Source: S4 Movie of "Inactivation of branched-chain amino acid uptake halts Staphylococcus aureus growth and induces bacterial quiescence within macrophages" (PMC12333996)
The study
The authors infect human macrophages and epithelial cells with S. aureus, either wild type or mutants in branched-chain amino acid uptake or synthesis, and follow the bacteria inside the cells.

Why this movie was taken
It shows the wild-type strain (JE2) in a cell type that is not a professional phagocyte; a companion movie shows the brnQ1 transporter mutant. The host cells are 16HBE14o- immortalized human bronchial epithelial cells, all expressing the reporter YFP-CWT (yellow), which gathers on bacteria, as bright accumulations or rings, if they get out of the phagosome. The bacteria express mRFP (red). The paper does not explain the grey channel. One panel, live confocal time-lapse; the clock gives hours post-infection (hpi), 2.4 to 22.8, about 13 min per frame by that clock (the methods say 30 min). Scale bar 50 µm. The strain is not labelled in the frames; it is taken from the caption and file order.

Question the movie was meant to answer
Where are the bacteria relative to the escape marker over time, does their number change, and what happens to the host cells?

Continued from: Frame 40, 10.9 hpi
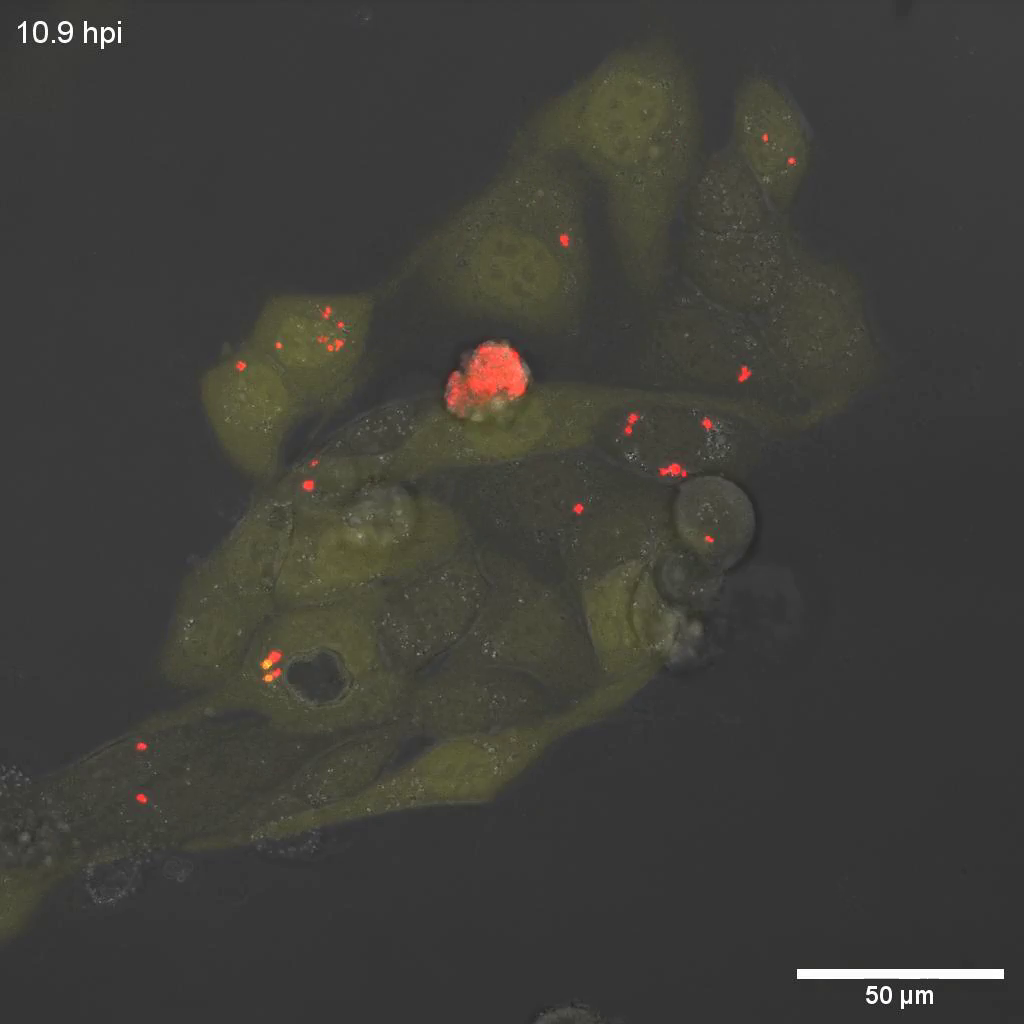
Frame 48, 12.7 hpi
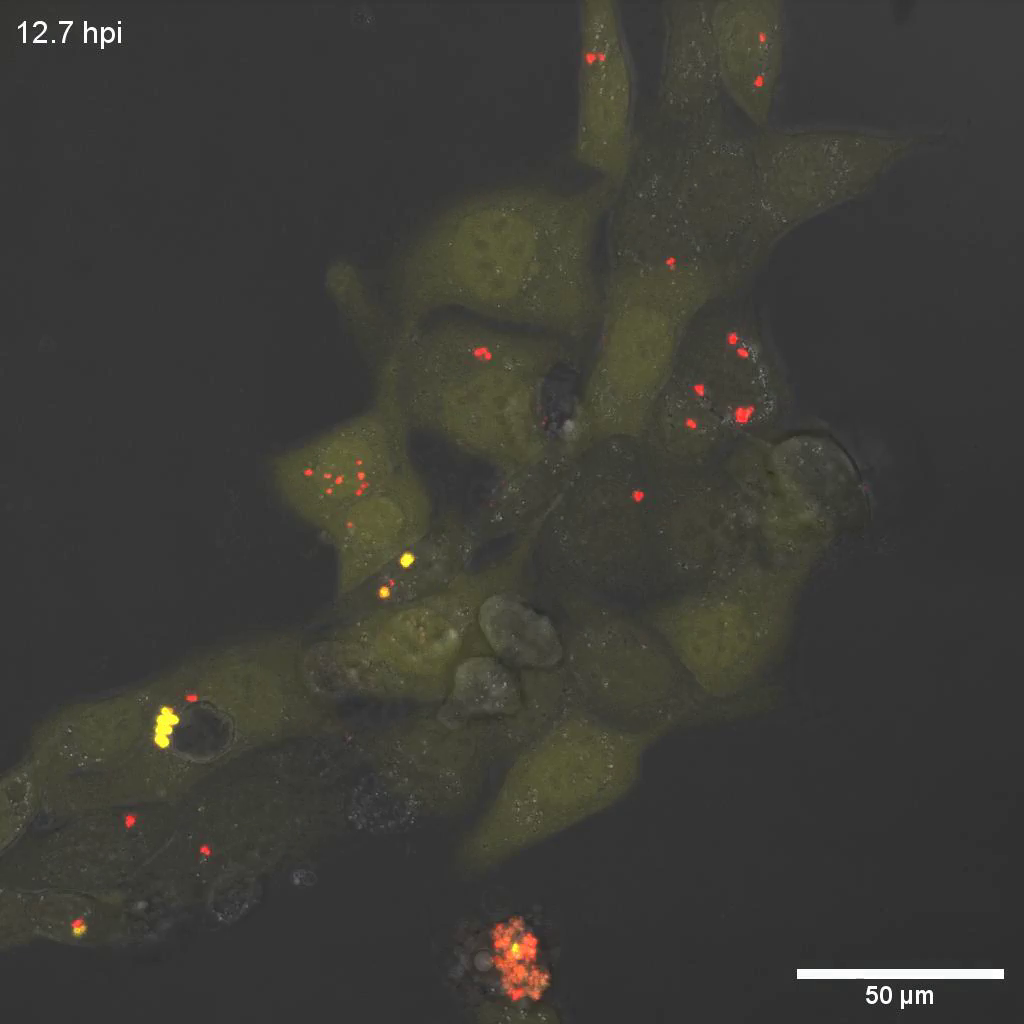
Phagosomal escape now spreads to cells infected since early on. In the host with the YFP-free cavity, YFP-CWT builds from partial to nearly complete coating by about 12.0 hpi, and the cluster lengthens modestly, from about 9 to 11 µm. One adjacent group stays uncoated, so vacuoles still fail separately. In the dim host above it, two small groups gain coating by 11.6–11.8 hpi but barely enlarge, and a group at the patch's lower left margin is partly coated by 12.7 hpi. All three hosts remain spread, the cavity host for nearly two hours, so collapse may require a larger bacterial load.

The former right-edge host now gives up its bacteria. Its mRFP fills a smooth envelope at 11.2 hpi, loosens into separate cocci at 11.4 hpi with a few outside by 11.6 hpi, and only an empty outline remains by 12.2 hpi. The envelope has probably opened; dispersal or lysis could follow. The lower-margin corpse returns to view at 11.2 hpi, so its earlier loss was partly focus, then empties by 12.2 hpi.

The cell below the patch is granular and collapsed by 11.4 hpi. Its coated cluster turns mostly mRFP by 12.2 hpi, while its uncoated mass stays separate until about 12.5 hpi.

Meanwhile, an epithelial cell without visible bacteria rounds by 12.5 hpi and divides by 12.7 hpi.

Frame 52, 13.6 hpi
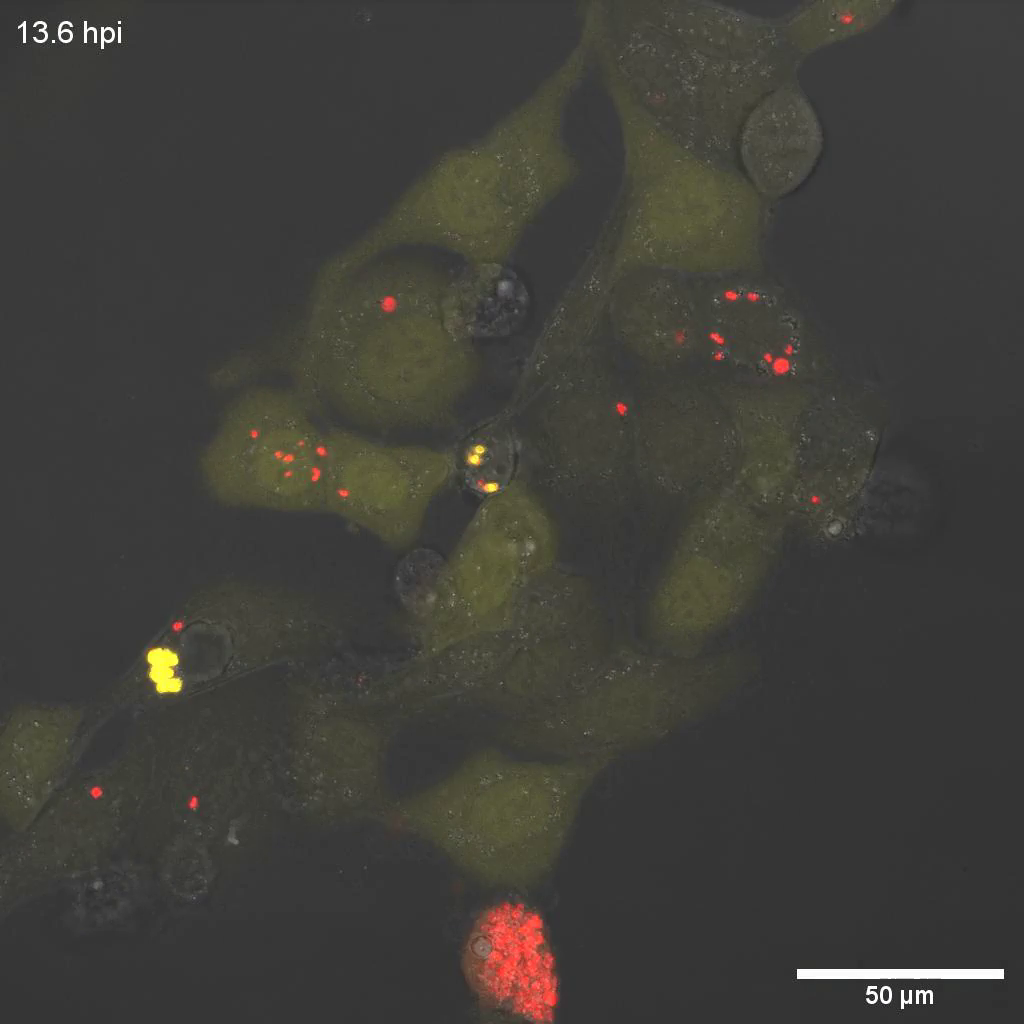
Escape now kills a host that carries few bacteria. The dim epithelial cell above the cavity host contracts through 13.1–13.3 hpi into a sharply outlined round body about 15 µm wide by 13.6 hpi, roughly two hours after its small groups gained YFP-CWT. This weakens my suggestion that collapse needs a large bacterial load; toxin action or prior injury may matter more, though death itself is inferred from shape.

In the cavity host, the coated cluster grows from about 47 to 80 µm² in under an hour, supporting cytosolic replication, while diffuse YFP dims and the cell narrows by 13.6 hpi. Bacterial walls may be drawing reporter from the cytosol, or the membrane may be starting to leak. Its neighbouring bacterial group remains uncoated. The lower-left group becomes fully coated by 12.9 hpi before leaving view.

The lower corpse's mRFP mass about doubles in area as YFP-CWT disappears, consistent with continued growth, though it also moves into view. The bright left-hand cell is one of the two daughters formed at 8.3 hpi, its sister beside it. Its roughly ten bacterial spots, traceable through that mitosis, stay small and uncoated despite ample reporter, so they are probably still enclosed. The recent daughters respread, and another cell rounds smoothly by 13.3 hpi, probably for mitosis.

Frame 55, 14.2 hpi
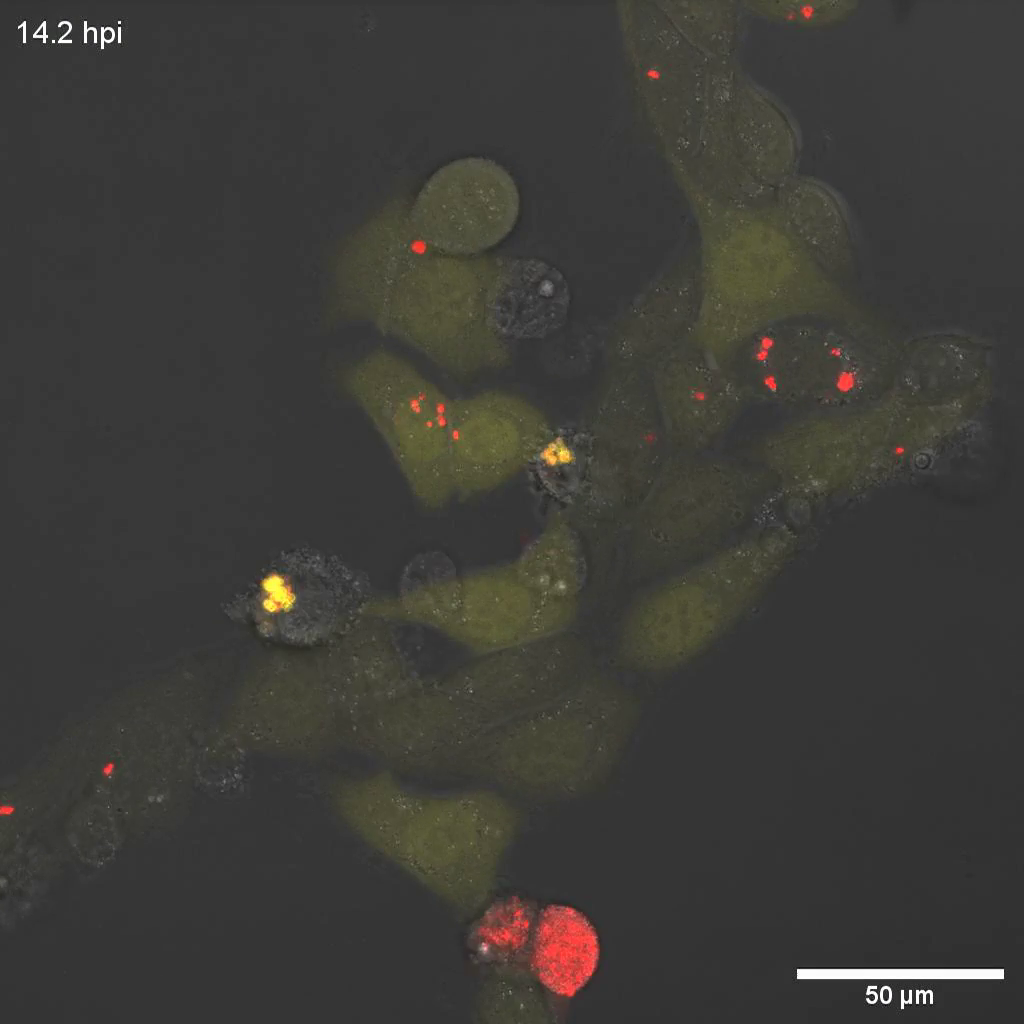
The host with the cavity now dies, completing the breach-to-collapse sequence roughly three hours after its *S. aureus* first gained YFP-CWT. It pulls in its edges from 13.8 hpi, and by 14.0–14.2 hpi it is a granular, blebbed body without diffuse YFP. Its cluster stays coated but looks smaller, probably through compaction or focus. The dim host that had rounded above it also turns blebbed and granular, strengthening the inference of death, and its coated groups are drawn together.

In the lower corpse, mRFP resolves into a smooth, densely filled sphere about 16 µm wide and a looser lobe. The bacteria may be packed inside a residual membrane, or a second corpse may be coming into focus.

Bacteria in the bright left-hand cell remain uncoated and the cell survives. The earlier smoothly rounded upper-right cell appears to divide by 13.8 hpi, and a YFP-expressing upper cell retracts and rounds smoothly by 14.0 hpi, probably entering mitosis.

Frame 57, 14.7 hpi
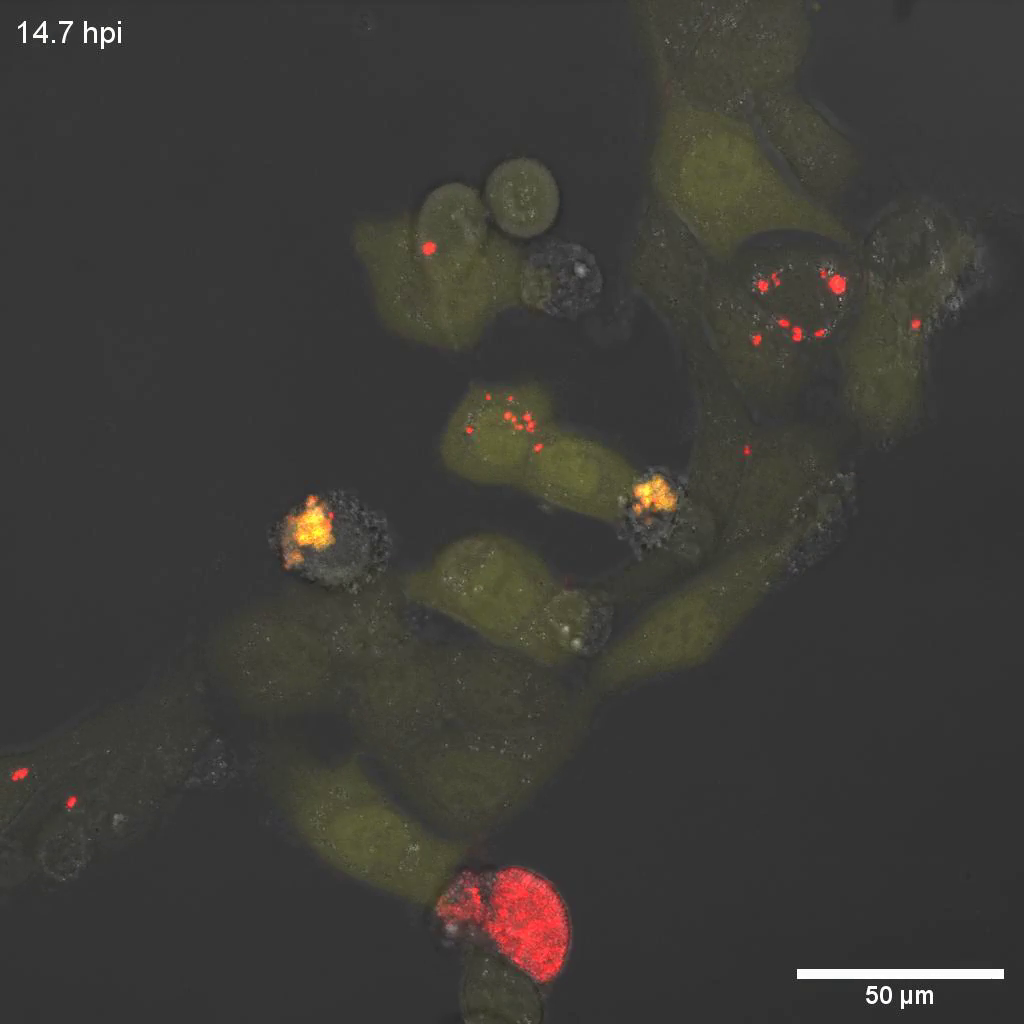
In the two hosts that collapsed most recently, *S. aureus* now takes on the mRFP-dominated look of older corpses. Their coated clusters keep a strong YFP-CWT core, but by 14.7 hpi the larger widens from about 9 to 11 µm and the smaller from about 6.5 to 9 µm, with mRFP-rich fringes. New bacterial walls probably outnumber a reporter pool that a dead cell cannot replenish. The increase would need about one doubling or slightly more in half an hour, near the fastest *S. aureus* growth, so replication could account for much of it, with loosening or focus adding to it. It supports the earlier view that the smaller clusters at 14.2 hpi did not reflect bacterial loss.

In the lower corpse, the dense mass enlarges from about 16 to 21 µm wide yet keeps a smooth edge, as if multiplying cocci were stretching a residual membrane, though focus may contribute.

The bright cell's bacteria stay uncoated as it shortens without blebbing. In the YFP-poor right-hand cell, uncoated spots ring a dark oval area, probably the nucleus, and one has become a round group about 5 µm wide. Weak reporter could hide escape there, but growth inside a vacuole is also possible.

The smoothly rounded upper cell divides between 14.4 and 14.7 hpi, confirming mitosis.

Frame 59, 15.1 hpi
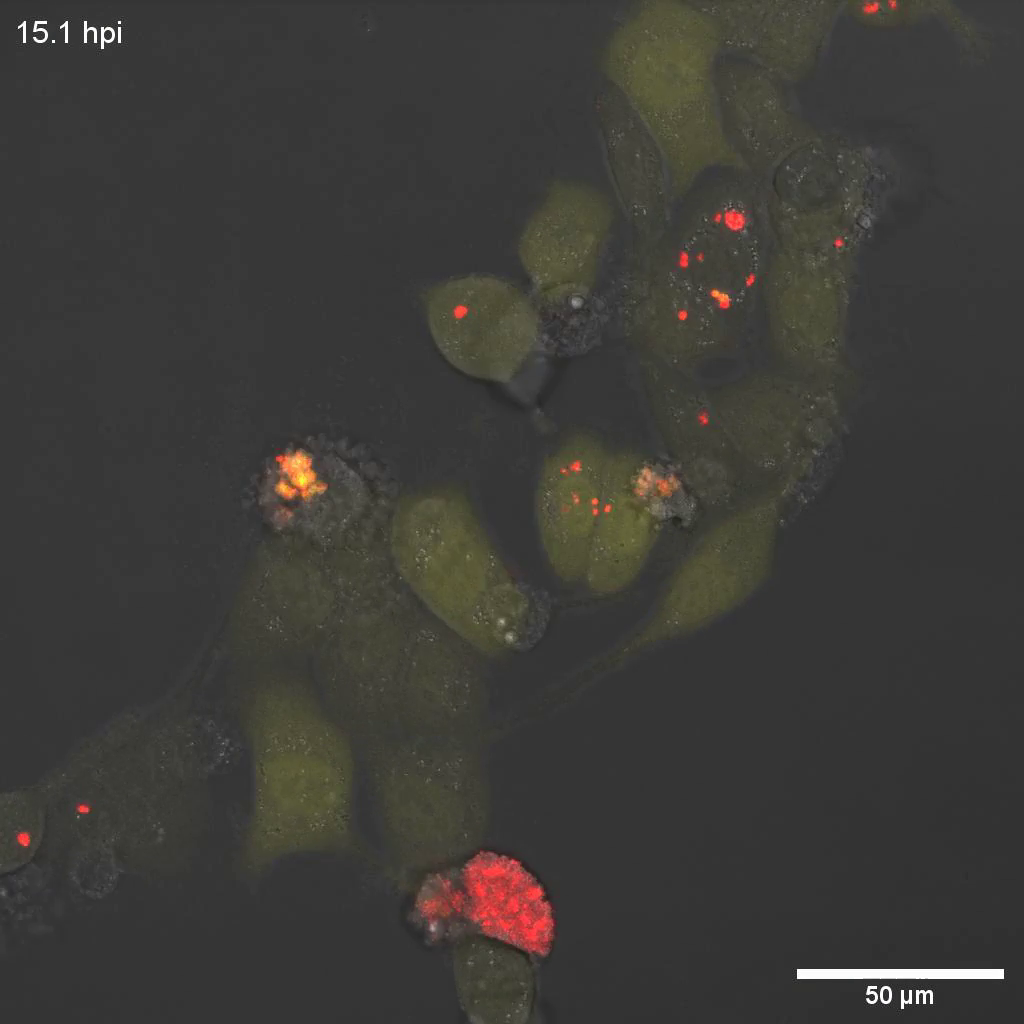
Phagosomal escape now begins in the YFP-poor right-hand cell. One bacterial group beside its dark oval area gains YFP-CWT at 14.9 hpi and stays coated at 15.1 hpi, while the rest of the ring remains mRFP-only. Even this dim cell can therefore report a breach, which eases my concern that weak expression hid escape. The uncoated groups are probably still enclosed, and the host remains spread, so breach again precedes visible injury.

In the two recent corpses, YFP-CWT weakens further relative to mRFP. The cluster in the smaller corpse also looks looser and dimmer, fitting reporter loss plus dispersal or defocus. In the lower corpse, the bacterial mass stops enlarging and exchanges its smooth edge for a ragged, granular one. A membrane that had held the cocci may have ruptured, though a shifted focal plane could look similar.

The bright cell shortens further against its neighbour, its bacteria still small and uncoated. The recently divided upper cells are losing their rounded shape, consistent with respreading.

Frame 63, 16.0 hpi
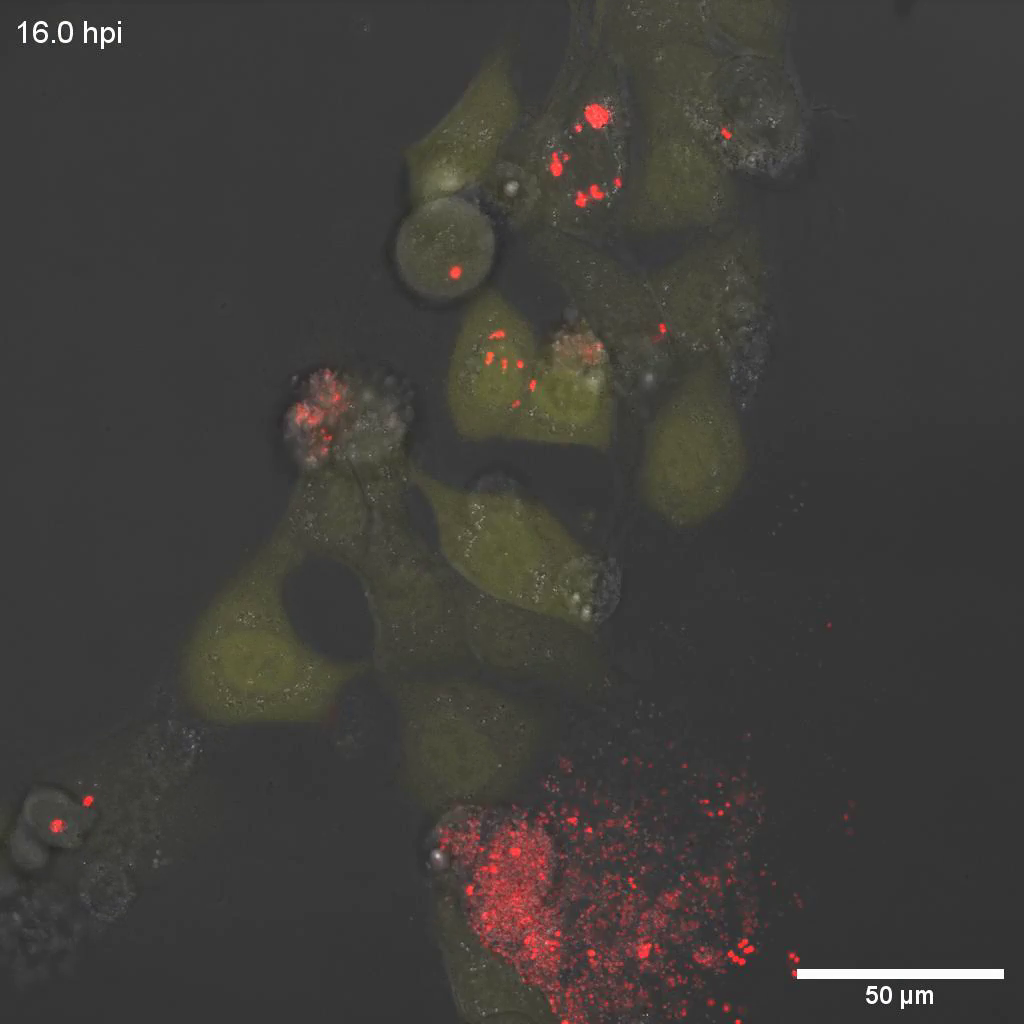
The lower corpse ruptures, turning an intracellular infection into an extracellular one. Its mRFP bacteria draw together into one smooth, tightly packed sphere about 25–30 µm wide by 15.8 hpi, and by 16.0 hpi they scatter as single cocci and small clumps across more than 70 µm. Multiplying cocci probably strained a weakened envelope until it burst; growth alone could not spread them this far in 13 minutes. The smooth sphere also shows that the ragged edge at 15.1 hpi was not the final rupture. Released cocci could infect neighbours, but none is yet seen entering one.

In the larger recent corpse, YFP-CWT is nearly gone by 15.5 hpi, again fitting leakage or dilution. The ring cell's coated group loses its reporter by 15.3 hpi, so that breach is less certain; dilution, resealing or focus could explain it. Its largest group grows slightly, and the host survives.

Bacteria in the bright left-hand cell stay small and uncoated. Its upper-left neighbour, carrying one uncoated group, rounds smoothly, probably for mitosis, while a rounded lower-left cell becomes lobed, through division or blebbing.

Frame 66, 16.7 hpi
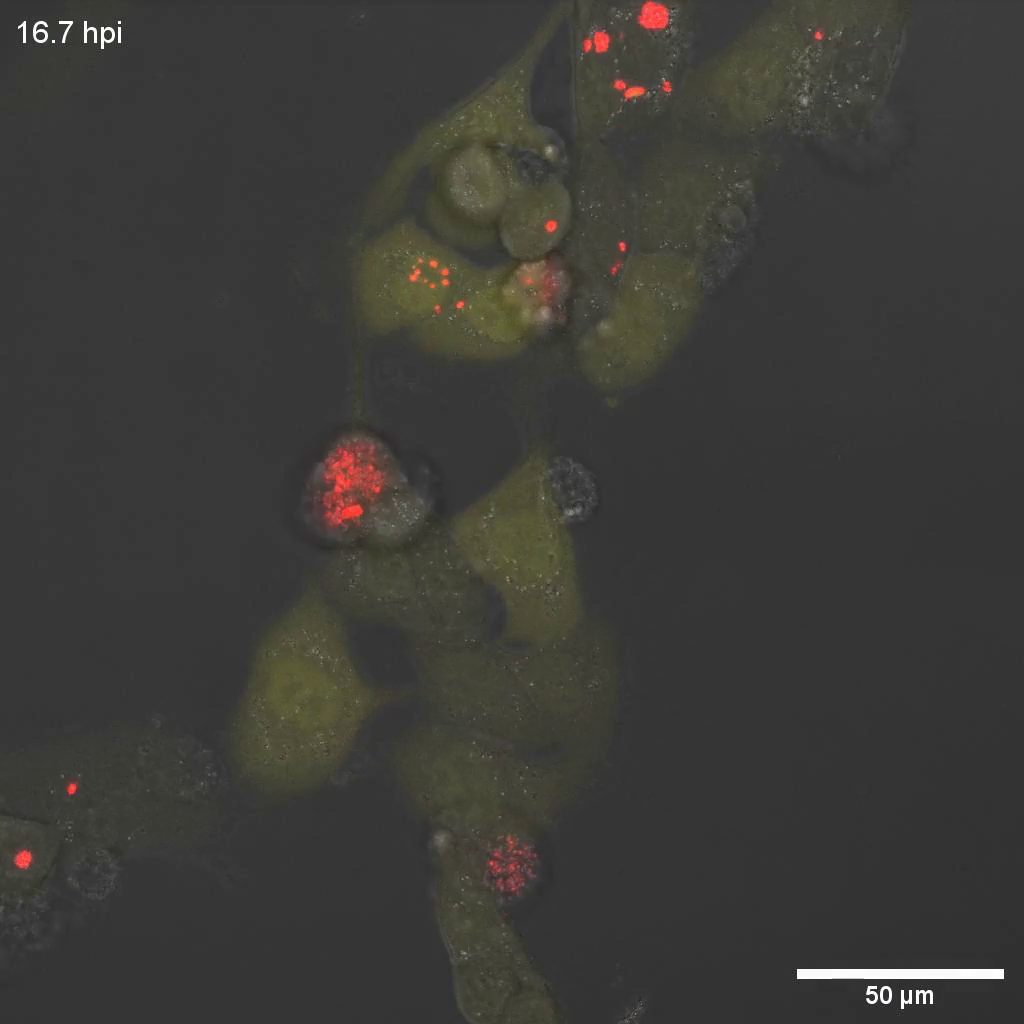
The burst corpse now loses most of its released *S. aureus* from view, leaving only a small remnant of the infection there. The scattered cocci shrink to a trail by 16.2 hpi, and a compact sphere about 13 µm wide remains from 16.4 hpi. Most bacteria were probably carried off in the medium or lysed once exposed; a lytic enzyme such as lysostaphin, kept in the medium of similar assays (PMC7773986), would erase their mRFP, but its use here is unknown. No neighbour visibly takes up a bacterium. The remnant may be cocci still held in part of the host's envelope.

In the larger recent corpse, mRFP becomes brighter and denser within a smoother outline, consistent with growth in the dead host, though focus may contribute. The ring cell stays alive. Its largest group expands from about 6 to 7.5 µm without coating, suggesting replication in a vacuole, while another group gains partial YFP-CWT coating at 16.4–16.7 hpi, so a breach there becomes more likely.

The rounded cell with one uncoated group divides by 16.2 hpi, with visible bacteria in only one daughter. The lower-left cell loses its lobes and flattens, favouring division over lethal blebbing. The bright cell's bacteria remain small and uncoated.

